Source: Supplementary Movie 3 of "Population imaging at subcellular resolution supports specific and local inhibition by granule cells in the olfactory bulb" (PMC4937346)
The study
The authors image calcium signals in many granule cells (axon-less inhibitory interneurons) at once, by two-photon microscopy through a window over the olfactory bulb of living mice, mostly anaesthetised, while odors are delivered.

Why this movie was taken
It is a control experiment in which bicuculline, a blocker of GABA-A inhibition, was applied to the bulb surface before giving the odor ethyl tiglate. Granule cells express the calcium sensor GCaMP3 (brighter when calcium rises) from an injected virus. Single panel: the opening frames show resting fluorescence in grey; later frames show relative fluorescence change in colour, from blue (little) to red (about 25% above rest). A red dot at top right marks odor presentation (5 s in the methods); the clock at bottom right reads 0 s at odor onset. Imaging was typically 4 frames per second. The scale statement is cut off; the companion movie without bicuculline is 300 x 300 µm.

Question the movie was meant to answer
With inhibition reduced, does granule cell fluorescence change around odor presentation, and if so in which cells, where and when?

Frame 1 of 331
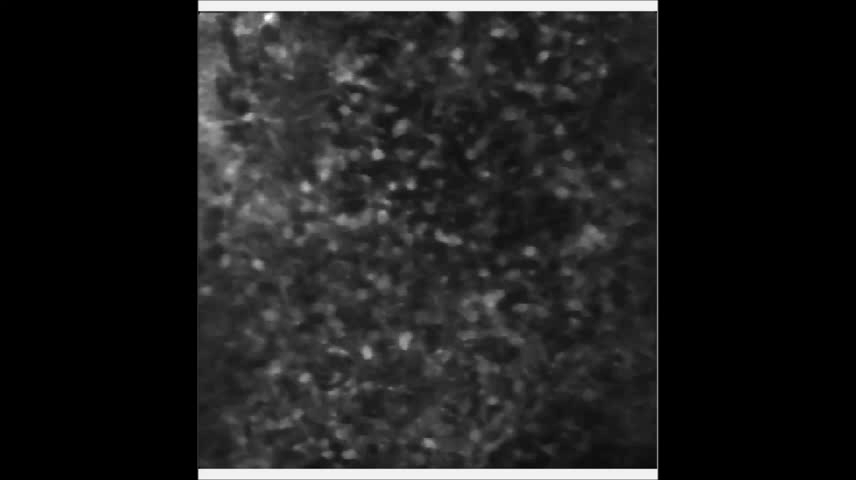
Granule cells, the small axon-less interneurons of the olfactory bulb, fill this field. From other work, mitral and tufted cells carrying odor input release glutamate onto granule cell dendritic spines, and the spines release GABA back at the same reciprocal synapses. Granule cells are themselves held down by GABA from deep short-axon cells and from basal forebrain fibres. Depolarisation admits calcium through NMDA receptors and voltage-gated channels, and GCaMP3 reports it, more slowly than the spikes themselves. Bicuculline should weaken both controls, freeing mitral and tufted cells to drive granule cells harder and removing direct inhibition from granule cells. Ethyl tiglate will test whether their odor responses then become larger, more widespread or longer.

For now the image gives the resting baseline. Many compact somata, roughly 8 µm wide if the field is 300 µm, lie singly or in small clusters, as granule cells typically do, within a dimmer haze that is probably their dendrites and out-of-focus cells. Dark gaps are probably vessels or uninfected cells. The brighter diffuse patch along one edge may be denser labelled neuropil. Brighter cells need not be more active, because resting brightness also depends on viral expression and focus; only change over time will reveal responses.

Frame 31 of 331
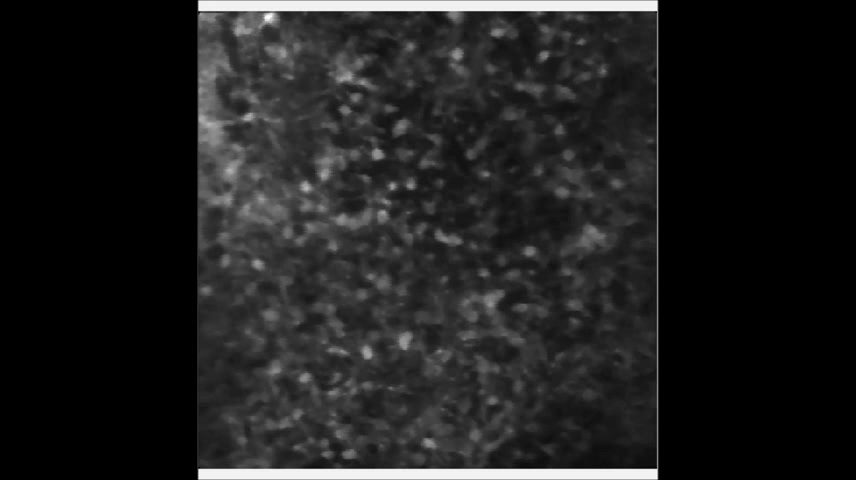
The granule cells cannot yet be watched over time: the resting view is one unchanging image held on screen. The somata, clusters and dark gaps are identical throughout because nothing new has been recorded, so this stretch is only the reference against which the odor trial will be compared. No odor marker or clock has appeared.

It is therefore no evidence that the cells are silent, since spontaneous calcium transients could not show. It also cannot say whether bicuculline has already raised resting calcium, because there is no pre-drug image of this field. If the drug has lifted every cell's baseline steadily, the change maps to come would subtract that out and show only departures from the new resting level. Resting brightness will still matter when judging which cells respond, because a brighter cell has more signal to change.

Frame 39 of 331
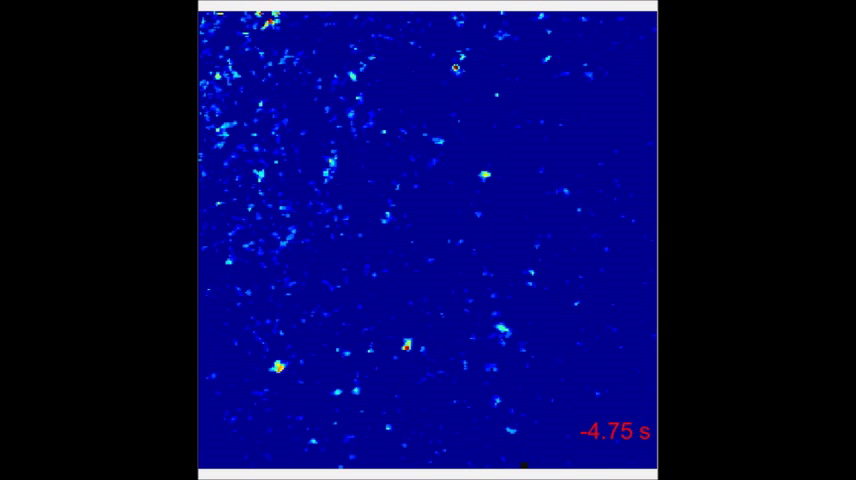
Before any odor arrives, most granule cells sit close to their resting calcium level, while a few appear to be raised on their own. The view now shows relative change, 4.75 s before odor onset, and most of the field is at the bottom of the scale. Against that quiet, isolated soma-sized spots stand out, several over or beside somata seen at rest, and neighbouring cells do not join them. Such scattered activity would fit spontaneous glutamate release from mitral and tufted cells, perhaps paced by breathing, reaching individual granule cells that bicuculline has partly freed from inhibition.

One frame cannot show a rise and decay, so these are only candidate transients. Two strong spots lie on one side of bright somata, where slight tissue movement could mimic a calcium rise. The weak speckle in the brighter neuropil could be dendritic calcium or noise. At this moment, at least, blocking GABA-A receptors has not produced a field-wide synchronous discharge.

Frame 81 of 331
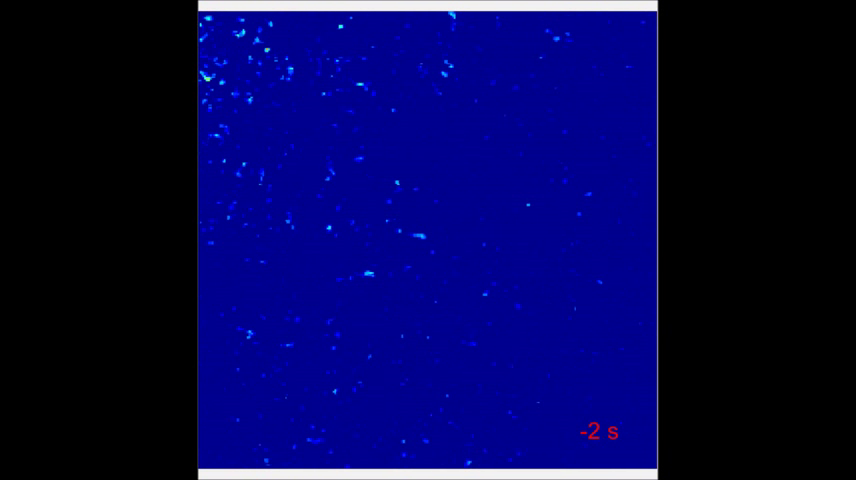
The granule cells stay near resting calcium as odor onset approaches, with no sustained or coordinated rise between -4.75 and -2 s. The strong soma-sized spots seen first collapse within 0.25-0.5 s and do not return. GCaMP3 usually takes several hundred milliseconds or more to dim after a large calcium rise, so some afterglow would be expected; brief tissue movement is at least as likely, although the tail of a real event remains possible.

The faint signal between cells also drains over the first second, most in the edge neuropil, then stays low. That graded fall looks like the recording settling, for example early bleaching or a small movement, more than a burst of activity. One small spot at the field edge flares repeatedly in the same place, perhaps a spontaneously active cell, perhaps movement at the border. The remaining flicker is strongest where cells are brightest at rest and changes place from frame to frame, so it is mostly noise. Reduced GABA-A inhibition alone is not driving visible bursts across these cells, leaving a quiet background for the odor response, though decreases below rest would not show on this scale.

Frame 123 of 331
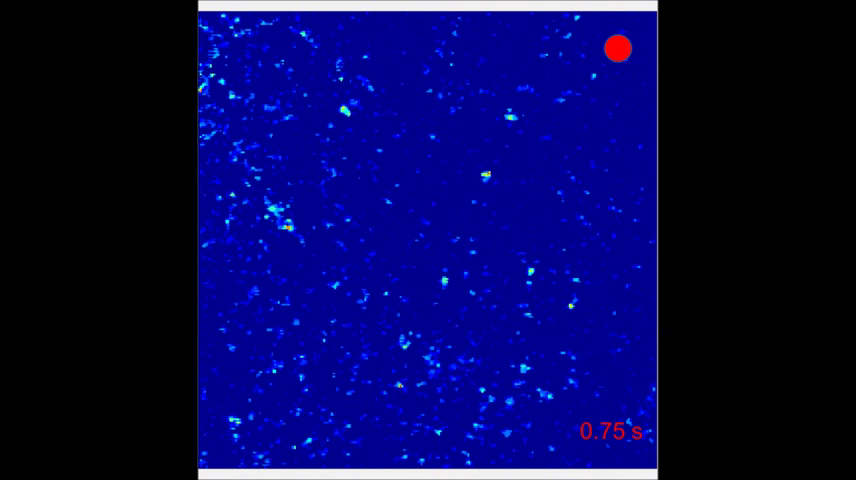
Granule cells may be starting to respond to ethyl tiglate, sparsely and with a short delay. Up to 0.25 s before the odor they remain near rest, with only brief, changing flickers. At 0.25 s after onset a few weak spots appear. By 0.75 s about ten separate soma-sized spots are raised, a few reaching the upper part of the scale, and weaker signal has grown in the brighter neuropil and among the cells on the far side of the field.

This timing fits odor being inhaled, mitral and tufted cells releasing glutamate, and calcium building up in the granule cells they contact, with GCaMP3 adding its own lag. The scatter suggests that, even with inhibition reduced, only some cells have been recruited so far.

It is still provisional. Most spots at 0.25 s have not persisted, and one of the brightest at 0.75 s also flared 1 s before odor, so it may be spontaneously active or prone to movement. Streaking in the edge neuropil also suggests some motion. A real response should persist or grow.

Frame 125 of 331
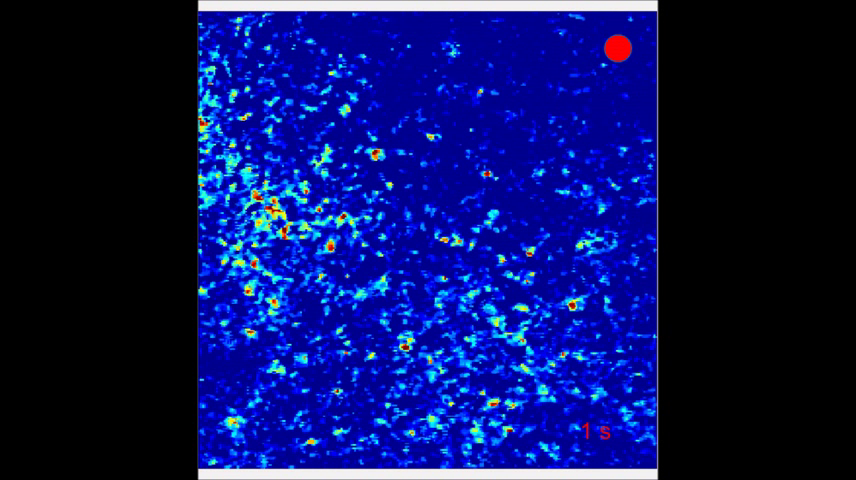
Granule cells are now being recruited together: between 0.75 and 1 s after odor onset, within one imaging interval, calcium rises across much of the population. Several early responders, including cells in the cluster beside the edge neuropil, persist and strengthen, which supports a real response, although others dim. Many new soma-sized spots join them, some at the top of the scale. The pattern matches brightening of cells in place far better than a shift of the tissue.

Such a shared, steep onset suggests a common volley of glutamate from mitral and tufted cells, perhaps locked to an inhalation, with NMDA receptors and voltage-gated channels carrying the calcium. The weaker signal between somata is probably dendritic, plus out-of-focus cells.

The cluster region looks densest while one corner stays almost quiet, but this cannot be read directly as stronger input to the cluster. The displayed change appears to grow with resting brightness, and the cluster and edge neuropil are brightest at rest whereas the quiet corner is dim. Weaker or later mitral and tufted input to that corner remains possible. Bicuculline's share cannot be judged without the untreated response.

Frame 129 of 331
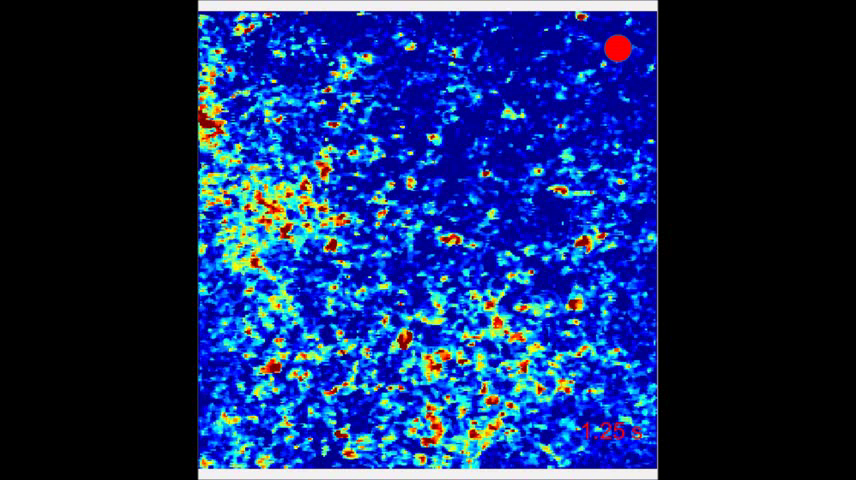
The granule cell response is rising at its steepest yet. Between 1 and 1.25 s the overall signal more than doubles: calcium climbs further in many cells already responding, and many more join. Several responders, in the cluster beside the edge neuropil and scattered across the far side, grow from small points into patches nearer soma size, many at the top of the scale. This persistence makes a real odor response more convincing than it was one interval ago, although at least one strong spot fades and some shifting may still be movement.

Signal between somata also climbs around the cluster, in the edge neuropil and across the far side. Dendrites are therefore probably loading with calcium alongside cell bodies, as expected if glutamate input is widespread and spikes or calcium spikes spread through the cells; out-of-focus somata also contribute. Continued input and GCaMP3's slow rise could both feed the increase. The quiet corner begins to fill but lags neighbouring cells. Recruitment is broad, and saturation of the scale now hides how large the strongest responses are.

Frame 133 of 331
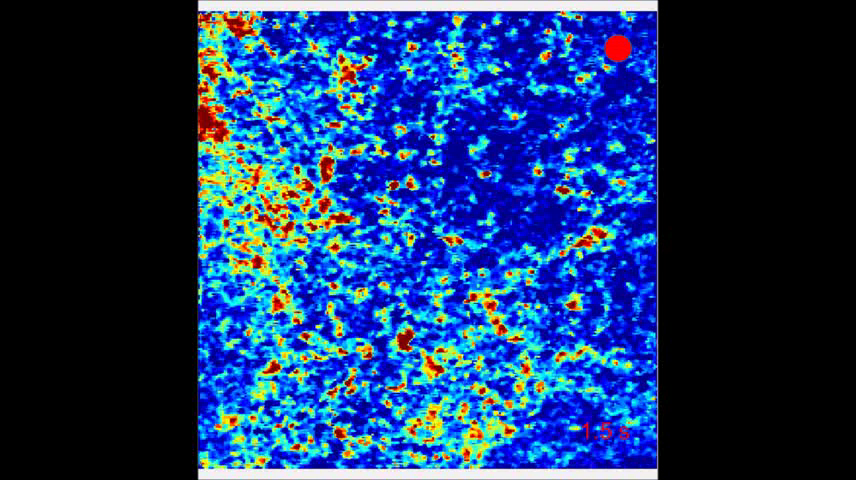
Granule cell recruitment is still widening at 1.5 s, but growth is now uneven from cell to cell. The steepest gains are in the edge neuropil and a group of cells nearby that was only weakly raised one interval ago and now reaches the top of the scale. One early responder beside the main cluster fills out to a whole soma-like shape, and one of two neighbouring cells further in jumps from weak to strong. Other strong spots shrink or hold, so this is not a uniform brightening, though small tissue shifts may explain some of the changes.

Staggered onsets could reflect differences in when mitral and tufted input arrives or when each cell reaches threshold, with GCaMP3's lag blurring the order. Signal between somata also spreads, probably dendritic calcium, while small dark gaps persist within the cluster, perhaps unresponsive or unlabelled cells. The quiet corner gains more scattered spots but still trails cells lying at the same level beside it, so a genuine delay there is plausible. Its low signal alone does not show spatial selectivity, because its cells are also dim at rest and the displayed change follows resting brightness.

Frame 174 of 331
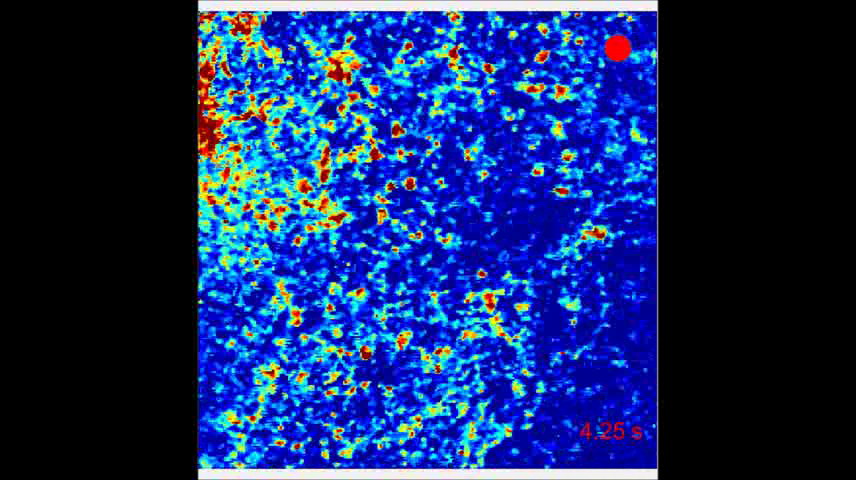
The granule cell response peaks and then starts to wane while ethyl tiglate is still being delivered. Calcium climbs until roughly 2-2.75 s, when many somata and much of the signal between them are at or near the top of the scale, and the corner that lagged gains separate responders, reaching half its own maximum 0.25-0.5 s after the cluster. From 2.75 to 4.25 s the overall signal falls by about 40%. It drains first and most completely in the far corner of the opposite half, a different region that had responded early and is close to rest by 4.25 s; elsewhere on the far side about half the signal remains. The edge neuropil, parts of the main cluster and some isolated somata hold on, although saturation may hide some of their decline.

The decline probably reflects waning glutamate release as olfactory receptor neurons or mitral and tufted cells adapt, or fatigue of granule cell synapses and firing; calcium extrusion would then clear the cells, with GCaMP3 lagging. If bicuculline's block is effective, GABA-A inhibition is unlikely to be the main brake, though GABA-B remains possible. Because decay differs between regions, bleaching alone explains it poorly, but slow focus drift or increased blood absorption could contribute.

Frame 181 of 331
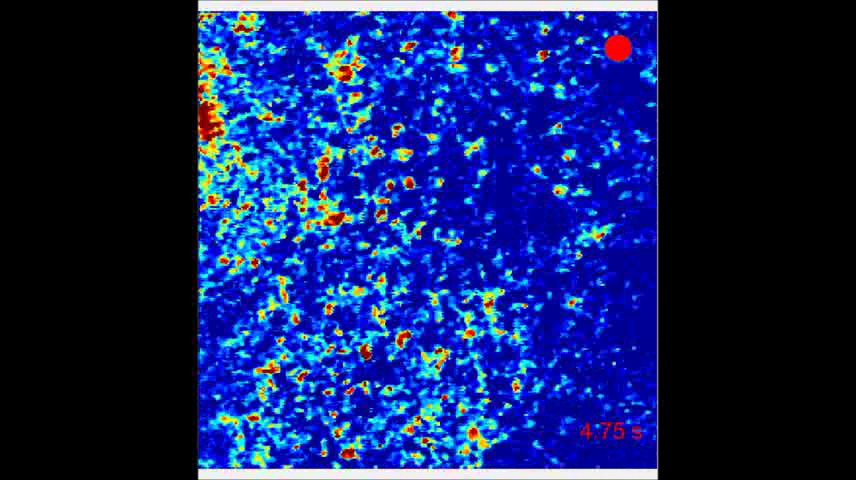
Granule cell calcium keeps falling while ethyl tiglate is still present, to a little under half its peak by 4.75 s. The signal between somata has thinned across much of the field, most completely in the far corner of the opposite half, and the strong zone in the edge neuropil has shrunk to a smaller core. Individual cells outlast this background: a neighbouring pair and an elongated group near the main cluster, plus several scattered somata, stay high. Cell bodies may clear calcium more slowly than thin dendrites, which have more membrane for their volume, or these cells may still be firing on residual mitral and tufted input.

The decline is not smooth. At 4.5 s many spots in the opposite half brighten or appear, some strongly, but most weaken or vanish 0.25 s later, while the cluster half falls at both steps. An inhalation-locked glutamate volley could cause the rise, but so quick a loss is hard to reconcile with GCaMP3's slow decay, so brief tissue movement probably contributes.

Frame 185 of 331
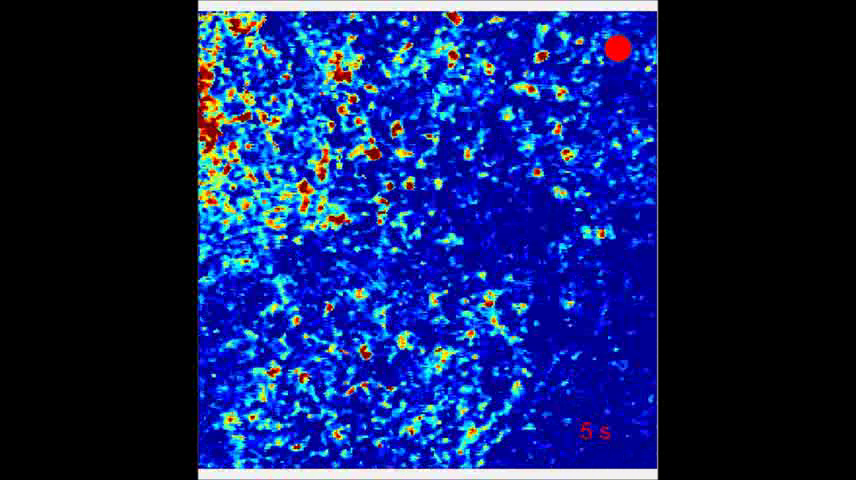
Granule cell calcium is still declining overall at 5 s, but the two halves of the field seem to part. In the half containing the edge neuropil and main cluster, signal recovers slightly; in the opposite half it keeps falling. The strong neuropil zone spreads back along the edge and several cluster somata fill out toward the top of the scale, while several bright spots in the other half fade.

This is more likely breathing movement seen through the scan than re-excitation of one half. Since about 2 s a small ripple has ridden on the response, returning every 0.8-0.9 s in the samples and later in each successive band of the field, over about half a cycle. A rhythm near 2.9 per second affecting the whole tissue, sampled line by line four times a second, would look like this, and it falls in the 2-5 per second range used to identify breathing in mouse olfactory bulb recordings (PMC4429559). A fainter ripple with the same lag was present before the odor. Each breath could also deliver a glutamate volley, but GCaMP3 should smooth most of that at this rate. The underlying event is therefore continued slow clearance.

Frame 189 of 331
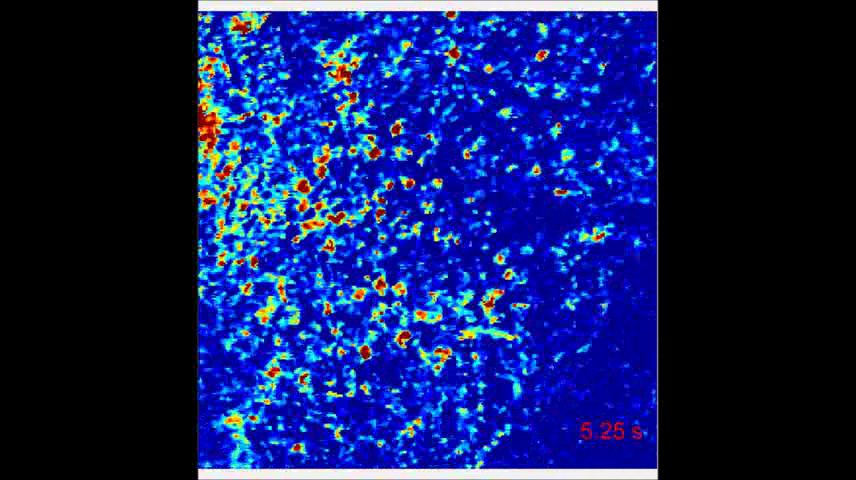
Granule cell activity outlasts the odor pulse: the marker is gone at 5.25 s, yet many cells remain strongly raised. Calcium cannot clear at once, GCaMP3 lags, and odor lingering in the nose may still drive mitral and tufted cells.

The edge neuropil shrinks toward its core and signal between nearby somata thins, while several main-cluster somata stay high. This fits cell bodies holding calcium longer than fine processes. In the half that had been fading, several somata strengthen, including two beside an already raised cell. The far corner of that half, which responded early, has drained almost to rest.

The low band separating the halves has filled in within one interval, as the breathing-rate ripple predicts when its phase passes down the field. The overall signal still falls slightly, so the gains in one half do not amount to an odor-off response; cells moving back into focus explain them more simply.

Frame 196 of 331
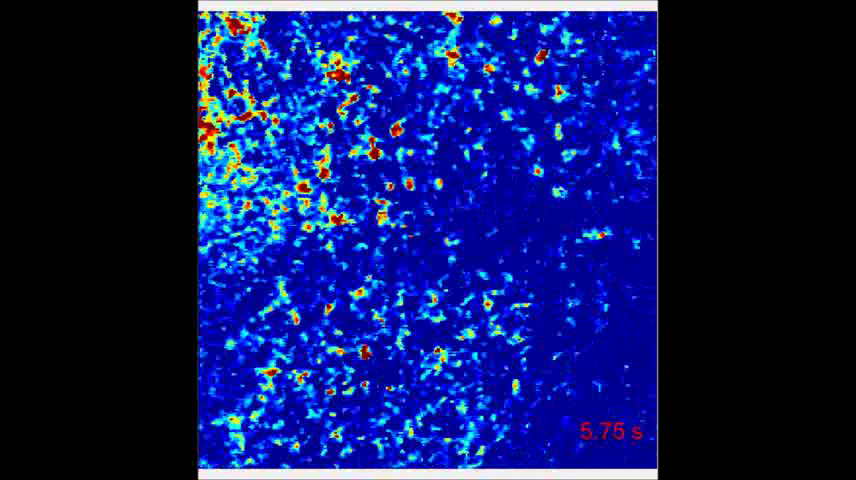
Granule cell calcium resumes its fall in both halves after the odor, and the remaining activity narrows to fewer cells. By 5.75 s the half opposite the main cluster has lost most of its strong spots, some still high at 5.5 s, though one compact soma stays near the top of the scale. Several main-cluster somata and isolated cells nearby also hold, so the late signal is uneven between cells. They may still receive mitral and tufted input, or may simply have larger calcium loads to clear; brighter cells also keep a larger displayed signal for longer.

The low band between the halves has returned after about three samples, and many spots vanish within 0.25 s, faster than GCaMP3 usually dims. This recurrence fits the same breathing-rate movement riding on the real decline.

The edge neuropil breaks from a solid core into strands and a ring. The ring encircles a dark round gap already visible at rest and wider than a granule cell soma, so it is probably labelled processes around a vessel or a large unlabelled cell.

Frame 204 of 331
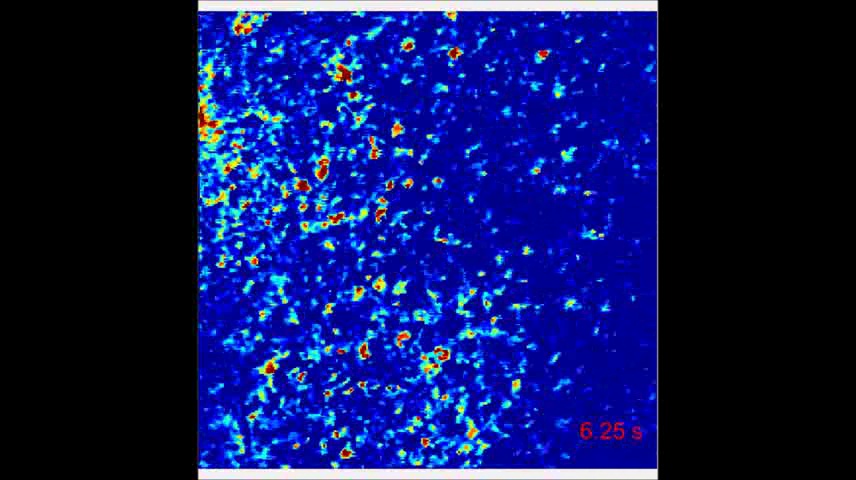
Granule cell calcium continues its net decline a second after the odor, leaving a set of somata that stay loaded while the signal between them thins. By 6.25 s the edge neuropil is reduced to a small core, whereas several main-cluster somata, isolated cells beyond it and one compact soma in the opposite half have stayed high since 5.75 s. That steadiness suits GCaMP3's slow decay and suggests real residual calcium, from large loads, slow extrusion or continuing mitral and tufted input.

Other cells come and go too fast for calcium alone. At 6 s the low band between the halves fills in and several rounded somata appear there, while cells nearer the margin dim; by 6.25 s one of those somata is lost, another is only a crescent, and marginal cells have returned. A dim zone that changes place between scans points to recurring movement, probably breathing or pulse, more than to fresh odor-driven volleys. The neuropil ring disappears too, so it was probably a passing change of focus.

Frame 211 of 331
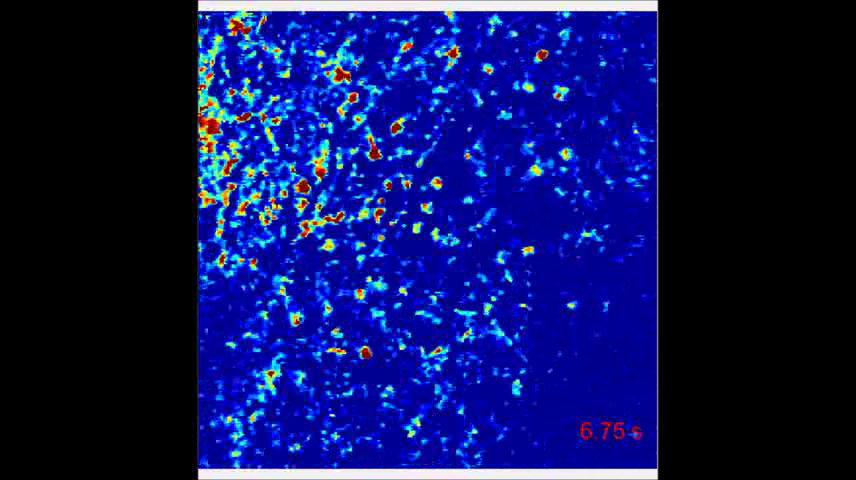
Granule cell activity continues its uneven post-odor decline, and the seeming retreat toward the main cluster and edge neuropil is partly a matter of timing. In the opposite half, many spots and much of the signal between cells thin from 6.25 to 6.75 s, though one compact soma stays near the top of the scale. Around the cluster, signal dips slightly at 6.5 s and then returns strongly, but several somata, an elongated group and isolated cells beyond stay high throughout, again suggesting real residual calcium.

The edge neuropil strengthens at 6.5 s and again at 6.75 s, while the opposite half falls. This opposition has recurred every three or four samples, as expected if breathing at roughly 2.9 per second moves the whole tissue while the scan reaches each band at a different phase. Lingering mitral and tufted input could add to the cluster's return, but the change is quicker than GCaMP3 decay easily allows. One soma regains a tapering extension, perhaps a proximal dendrite coming back into focus, or an adjacent cell.

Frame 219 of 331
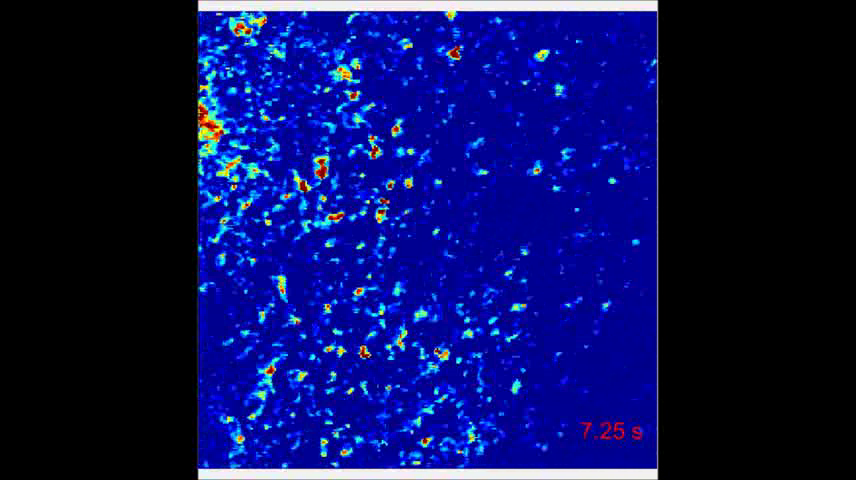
Granule cell calcium keeps draining, now visibly from the main cluster as well as the opposite half. By 7.25 s most of the signal between cluster somata has thinned and many weaker cells are near rest, while the edge neuropil keeps a smaller strong core. Several somata stay high at every step from 6.75 s. The elongated group breaks into separate rounded bodies joined by a thinner strand, then leaves one strong soma, so it was probably neighbouring cells plus a process. That is the pattern expected if bulky cell bodies clear calcium more slowly than thin dendrites, or if these cells received the largest loads.

In the opposite half, several somata brighten at 7 s, including a close pair, but most weaken 0.25 s later, one more turn of the breathing-rate movement rather than a fresh volley. The same rhythm may exaggerate the cluster's fall within this short interval. More than 2 s after the odor a residual response remains, but how far bicuculline prolongs it needs the untreated trial.

